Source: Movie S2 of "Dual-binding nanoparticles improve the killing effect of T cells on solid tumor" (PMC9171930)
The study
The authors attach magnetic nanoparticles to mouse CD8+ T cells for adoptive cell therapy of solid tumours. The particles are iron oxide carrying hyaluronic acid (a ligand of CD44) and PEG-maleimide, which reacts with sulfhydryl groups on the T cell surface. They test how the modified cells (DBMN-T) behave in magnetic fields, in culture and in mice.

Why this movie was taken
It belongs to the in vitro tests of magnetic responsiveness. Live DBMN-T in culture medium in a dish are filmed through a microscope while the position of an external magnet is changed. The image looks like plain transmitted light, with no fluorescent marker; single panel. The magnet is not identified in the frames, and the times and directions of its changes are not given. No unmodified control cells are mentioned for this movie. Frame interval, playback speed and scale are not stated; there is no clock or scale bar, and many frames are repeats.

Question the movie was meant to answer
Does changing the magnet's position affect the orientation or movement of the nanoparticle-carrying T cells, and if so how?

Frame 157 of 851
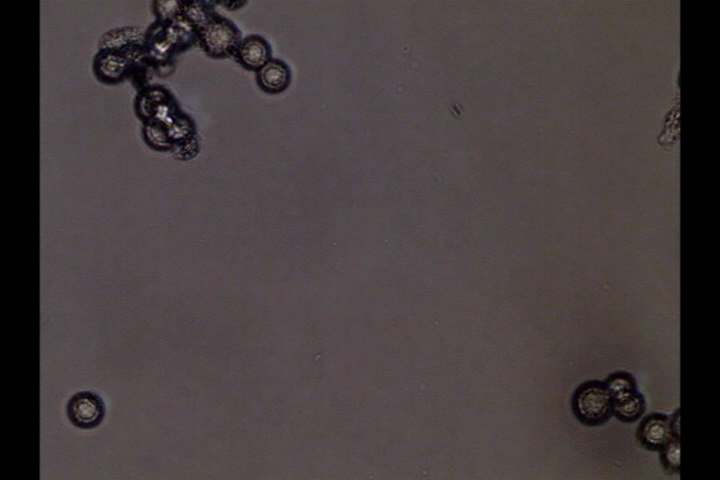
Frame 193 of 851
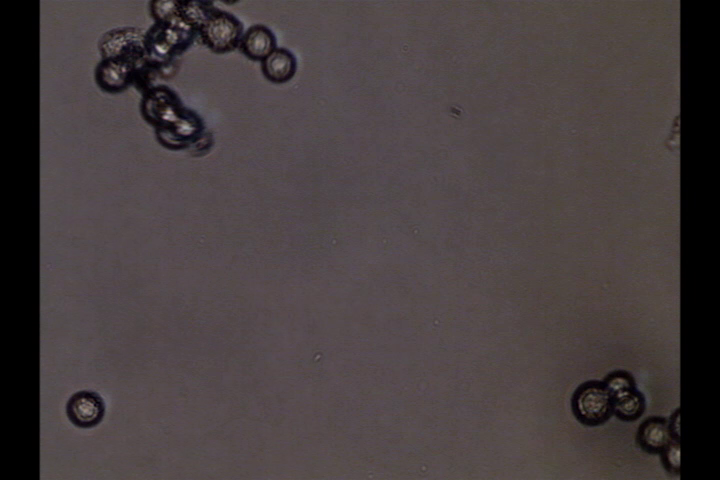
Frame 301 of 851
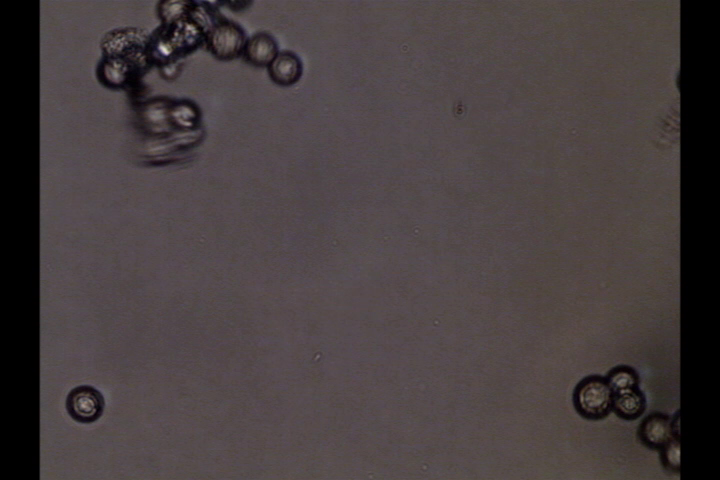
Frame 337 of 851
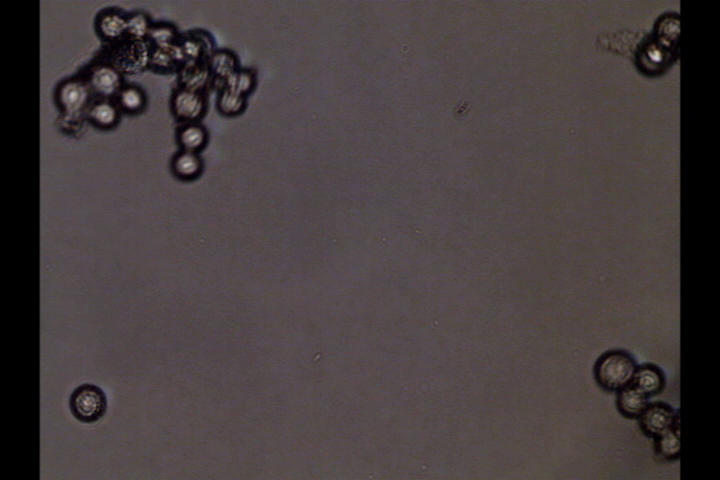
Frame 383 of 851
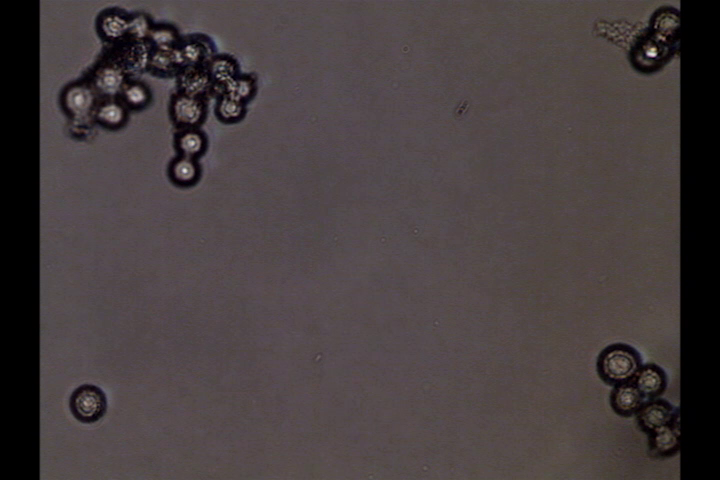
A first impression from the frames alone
The cluster's right chain holds through a large speck turn, then swings abruptly. Seen: between about 219 and 301 the speck reorients widely while the right chain keeps nearly the same direction and the lower arm only rolls. The arm then smears at 301 and the chain whips from pointing outward to hanging down by 337. This is more abrupt than the block's smooth catch-up in the last recording. Inference: stick-slip from dish contact, a field passing through vertical so that in-plane torque is briefly small, or an alignment with two equivalent directions that jumps once the field has turned past a limit.

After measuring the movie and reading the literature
Magnetic cell clumps swing together after a lull
In one unlogged episode, a clump of magnetic T cells barely turned while a nearby speck swung widely, and then all three clumps in view swung together as the speck turned again, which fits a change of the magnet better than one clump coming unstuck, although the magnet's position was not recorded.

What cannot be tested comes first: nobody recorded the magnet, field strength or time, and no unmodified or non-adhesive control exists. This is one episode in one movie.

The first reader saw a branched clump of magnetised T cells ignore a large field change and then jump. That is partly right. A small speck in the medium, taken as a compass, turned from about 126 deg to 177 and back through 134 and 102 to 72 deg by frame 241, then settled at 80-99 deg until 289. The turn was mostly earlier than stated. The clump's right chain turned about 7 deg first, then kept its angle within 1.7 deg from 229 to 301, while the lower arm rolled. By 349 the chain had swung from about -26 to -91 or -95 deg, by two hand readings. Only about four distinct images cover the swing, and the last recording's block makes comparable steps, so special abruptness is not established.

The strongest result is the rest of the field: 3 of 3 visible clusters begin to swing at 301-313, as the speck turns again. No visible link joins them. A field-wide trigger is therefore more likely than one clump coming unstuck or passing a private magnetic limit. The mismatch between clump and speck was already 31-62 deg during the hold, overlapping that of the swing, so lag at steady field does not fit the change in rate.

Why the clump held is less certain. I had favoured a field tipped out of the dish plane. The speck does shorten at 193-217, but through 229-289 it is close to full length, and at 301 the measure depends on threshold. Tilt fails for most of the hold. Weak field or friction with the dish must be added and neither is tested. The hold is clear in only 2 of 3 clusters; the upper-right fragment moves out and back during it. The speck's largest apparent turns gave small cluster responses. I therefore lowered the field-change reading to about 60%, with adhesion at 22%.

The paper says the cells rotate quickly when the magnet moves. Figures 1 and 6 and Scheme 1 show no rotation data; the supplement was readable as text only. Lag and a critical torque are established for single magnetic particles, and sudden reorientation with roll for dimers. What remains is a single, unlogged example in cell clusters, useful mainly as a caution that clumps and specks can give different pictures of the same field.

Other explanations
1. Dish adhesion or friction that lets go, 22% as main cause of hold and release. For: chain angle nearly fixed through a large mismatch; tilt fails for most of the hold. Against: 3 of 3 clusters go together as the speck turns; the arm could roll. A friction threshold crossed during a field change cannot be separated from the committed reading.
2. Two equivalent alignments with a jump past a limit, 8%. For: known in magnetic dimers (PMC13626079). Against: 3 differently shaped clusters move together; only one event, no second stable state shown.
3. Viscous lag in a steady field, 8%. For: a doublet in the first recording keeps turning while the speck stays near 122 deg; the last block lags. Against: about 0.2 versus 14-30 deg per image at overlapping mismatch.
4. Splice or sampling artefact, 2%. Against: continuous background, real motion blur. Sparse images do exaggerate the jump.

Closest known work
Nearest opened: PMC4753417 (passages): a magnetic microparticle in a rotating field lags it, and past a critical rate set by magnetic against viscous torque turns forward and back. Same: torque and drag decide whether the body follows. Differs: single particle, controlled field, no cells, no hold under a hand-moved magnet.
PMC13626079 (opened, passages): superparamagnetic dimers with two preferred angles, coupled roll and yaw, field-controlled switching. Same: roll with sudden turn. Differs: rigid beads in coils, repeated switching.
PMC4728338 and PMC11020374: search abstracts only; magnetic wires in cells with a synchronous/asynchronous transition; bead chains in a gradient.
Left as new: only one unlogged example in T-cell clusters. Seven searches gave no such report, which is weak evidence of absence.

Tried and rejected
Tilt as full explanation of the hold: rejected for most of it after the threshold test. First upper-right region missed the fragment at the frame edge; its 'quiet' hold was partly an artefact, corrected in a check. Tracking through the swing failed, so hand readings were made twice. Arm angle from tracking unreliable because it rolls. Two odd single-cell positions (325, 337) are matching errors. First crop for the second speck was wrong, redone. Block angle by moments is approximate and unusable at 757-769. Mean brightness does not reveal magnet movement. Speck lengths after 337 depend strongly on threshold and were not used.

